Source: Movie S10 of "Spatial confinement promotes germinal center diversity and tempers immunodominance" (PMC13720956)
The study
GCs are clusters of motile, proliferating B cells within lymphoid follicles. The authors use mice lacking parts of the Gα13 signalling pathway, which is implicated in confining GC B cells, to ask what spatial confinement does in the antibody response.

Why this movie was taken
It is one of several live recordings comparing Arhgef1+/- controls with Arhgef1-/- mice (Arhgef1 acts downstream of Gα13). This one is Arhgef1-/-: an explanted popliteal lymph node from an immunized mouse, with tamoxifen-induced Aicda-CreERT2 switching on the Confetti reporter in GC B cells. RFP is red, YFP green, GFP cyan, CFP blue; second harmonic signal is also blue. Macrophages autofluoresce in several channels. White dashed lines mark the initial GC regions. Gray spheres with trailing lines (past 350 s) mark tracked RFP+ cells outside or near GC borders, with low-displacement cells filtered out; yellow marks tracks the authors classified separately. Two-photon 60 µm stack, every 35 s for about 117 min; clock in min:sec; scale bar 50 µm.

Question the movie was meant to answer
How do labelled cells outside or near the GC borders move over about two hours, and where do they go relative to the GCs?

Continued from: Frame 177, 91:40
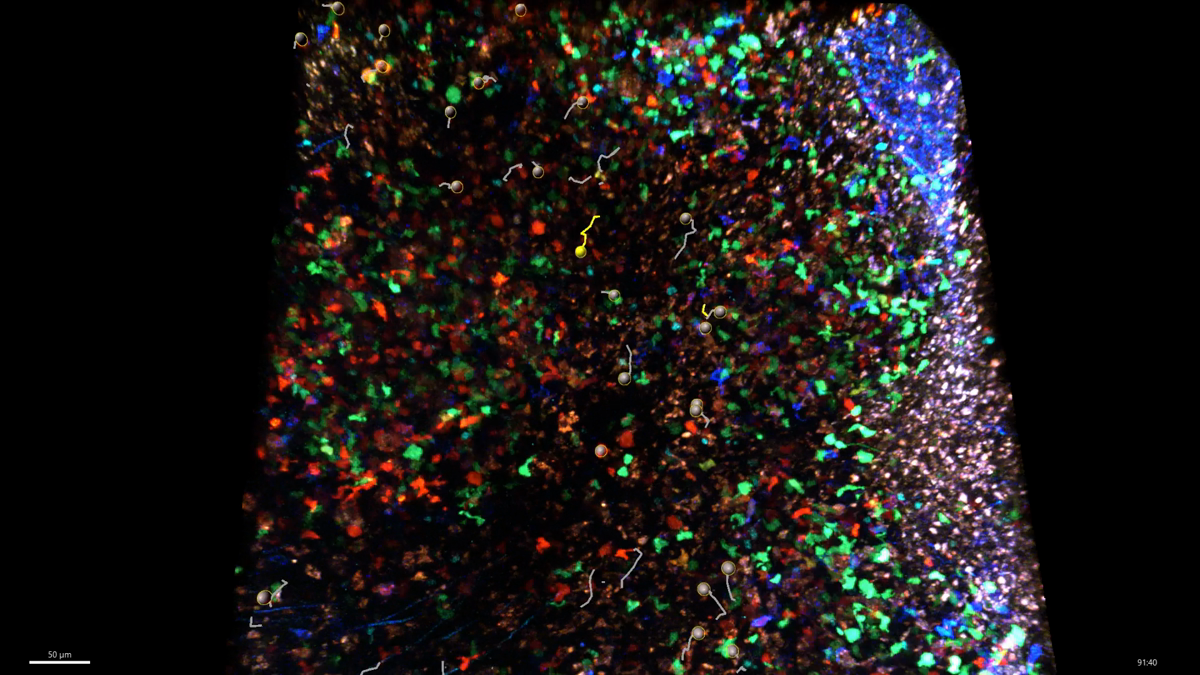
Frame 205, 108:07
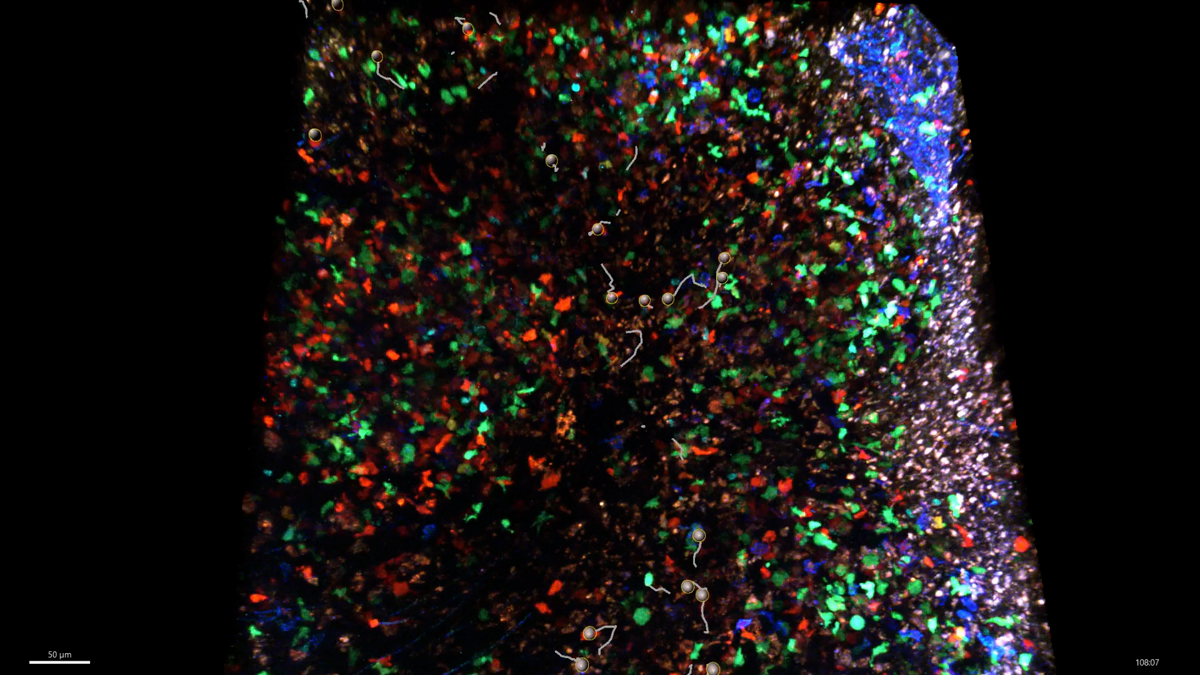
The border cells are still motile, and the last scored crossing cell completes its passage from the upper GC to the left one. It crawls about 45 µm along the left GC's border in roughly 6 min, slipping some 5 to 10 µm inside the initial outline, then stalls there until its track ends; so shallow a position leaves stable entry unproven.

Other cells test the same border. One dips 15 to 20 µm inside the left GC's tip and turns back out into the corridor within about 8 min. Another crosses from near the right GC toward the left one, covering about 45 µm before it meets a neighbour; one of the two continues to about 25 µm short of the left GC. Inside the right GC's initial outline, two tracked cells climb close together, then part: one turns into the corridor and covers about 30 µm in 3 min, while the other continues up. In the corridor one cell descends 30 to 40 µm and another barely moves, while several near the lower GC climb 20 to 30 µm.

Entry that reverses within minutes suggests that the border is permeable and that crossing it does not by itself commit a cell. Weak Arhgef1–RhoA restraint probably permits this, with any chemokine pull only biasing it. Most labelled cells remain clustered, so other retention or attraction cues probably persist.

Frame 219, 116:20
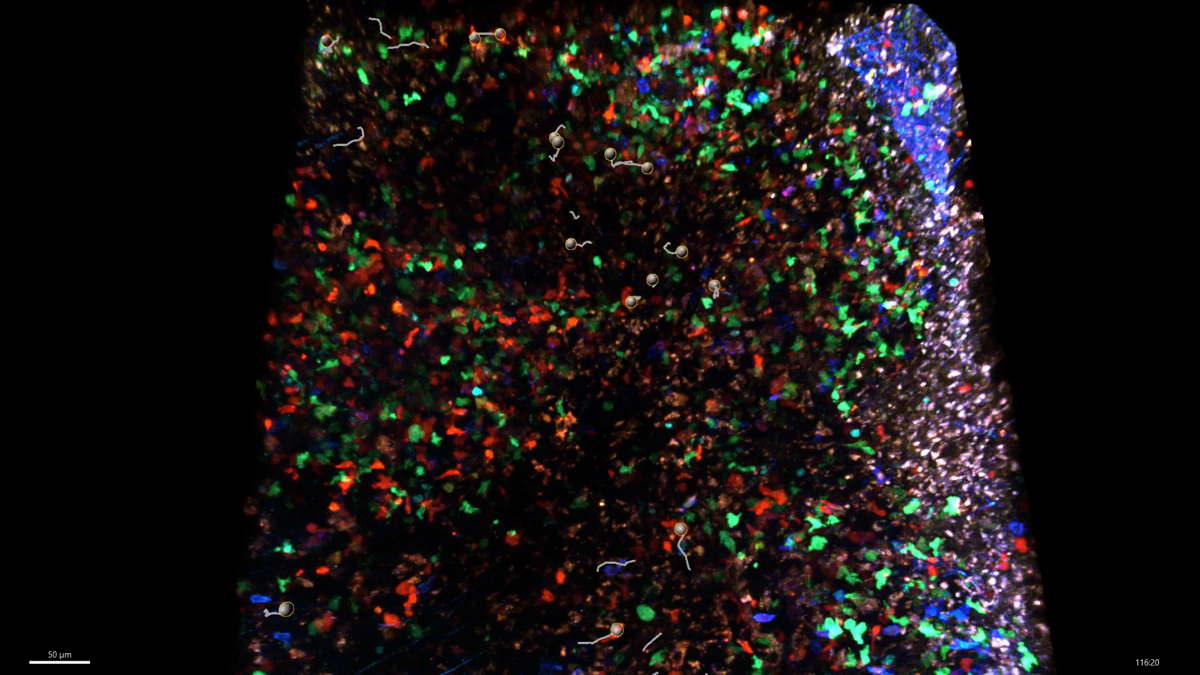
The border cells end the recording still motile, but corridor cells have slowed: their typical net speed falls to about 3 µm/min, from roughly 4.5 to 6.5 earlier. One tracked RFP+ cell slides about 25 µm down just inside the right GC's initial outline, then stays within about 10 µm for roughly 6 min. Several neighbours in the corridor also linger.

Movement persists near the lower GC: one cell climbs about 45 to 50 µm through the initial GC region to its upper border at around 6 to 7 µm/min, while two others crawl some 30 to 35 µm across sparse tissue toward that GC. One reaches its initial outline before its track ends and the other is still outside. Long pauses beside active cells argue against a general loss of motility in the explant; the pauses could reflect cell contacts, local cues or ordinary stop-and-go crawling.

Over two hours, cells left GCs and reached neighbouring ones in several directions: one crossing track ended inside its destination's initial outline and others ended on or just short of a border, but none was followed long enough to prove stable residence. That fits weak Gα13–Arhgef1–RhoA confinement with residual retention, since the clusters persist. Only the control movies can show how much is due to Arhgef1 loss.

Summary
Germinal center (GC) B cells crawl continuously. In other work, Gα13 signalling, with Arhgef1 immediately downstream, confines them to the follicle center [PMC11362015]. In this Arhgef1-deficient node, four dense clusters of mixed Confetti reporters are present at 0:00, with labelled cells already between them. Most tracked RFP+ cells average about 4–9 µm/min, with runs at 10–11 µm/min, and turn often. By 23:30 they cross the initial outlines both inward and outward. By 35:15 two pass each other in the narrow gap between the left and right GCs, and by 47:36 several enter the right GC's outline. Four tracks scored by the authors as crossing GCs run from the left GC to the upper GC's border (35:15 to just after 75:48), from the left GC toward the right one (about 54–75 min), from the left GC's tip into the right GC (74–88 min) and from the upper GC to the left GC's border (72–101 min). At 116:20 corridor cells have slowed. Clusters persist, but their edges look less distinct, partly through tissue drift and RFP fading. Weak RhoA restraint with residual attraction is a plausible explanation.

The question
The movie answers this largely. Labelled cells outside or near GCs move actively but without a shared direction: they follow margins, turn, pause, enter the corridor and reach neighbouring GCs. The clearest transfer ends about 10 µm inside the right GC's initial outline (about 88 min). The track from the upper GC ends 5–10 µm inside the left GC's outline, one from the left GC ends within a cell diameter of the upper GC, and one stops about 15–30 µm short of the right GC. Traffic therefore runs left to right, left to upper and upper to left. No track proves stable residence, and depth is unresolved. Outlines are drawn only on the opening frame, and tissue on the right side later shifts some 30 µm toward the left GC, so late borders are approximate. In two control recordings of the same length no track is highlighted as crossing, which fits a genotype effect. Track selection still prevents estimating transfer frequency here.

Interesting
1. Arriving at a GC is separable from joining it. One crossing cell stalls in mid-corridor and diverts to the upper GC (75:48), one stalls just inside the left GC's border (108:07), and an ordinary cell dips 15–20 µm inside the left GC and leaves within about 8 min (by 108:07). Perhaps joining needs antigen, T-cell contact or chemokine responsiveness. The paths are fairly certain; their cause is not. Test with labelled T cells and follicular dendritic cells, plus CXCR5 or CXCR4 blockade.

2. Corridor cells alternate lingering with runs of about 70–80 µm (35:15, 47:36); one cell probably crossed from the right GC's margin to the left GC's side and back. Pausing and moving cells coexist at 116:20. This could reflect switching motility states or stromal contacts. I am moderately sure of the pattern. Test with complete three-dimensional tracks, including low-displacement cells, a stromal reporter and a random-walk null model.

3. The left–right border appears to blur between 0:00 and 116:20. Continued exchange could gradually merge GCs, but confidence is low: stationary autofluorescent bodies show the right side sliding about 30 µm toward the left GC, which itself shifts only about 6 µm, and RFP label also fades in the control nodes. Test with drift-corrected density maps of every reporter in both genotypes, and photoconversion of one GC to measure exchange.

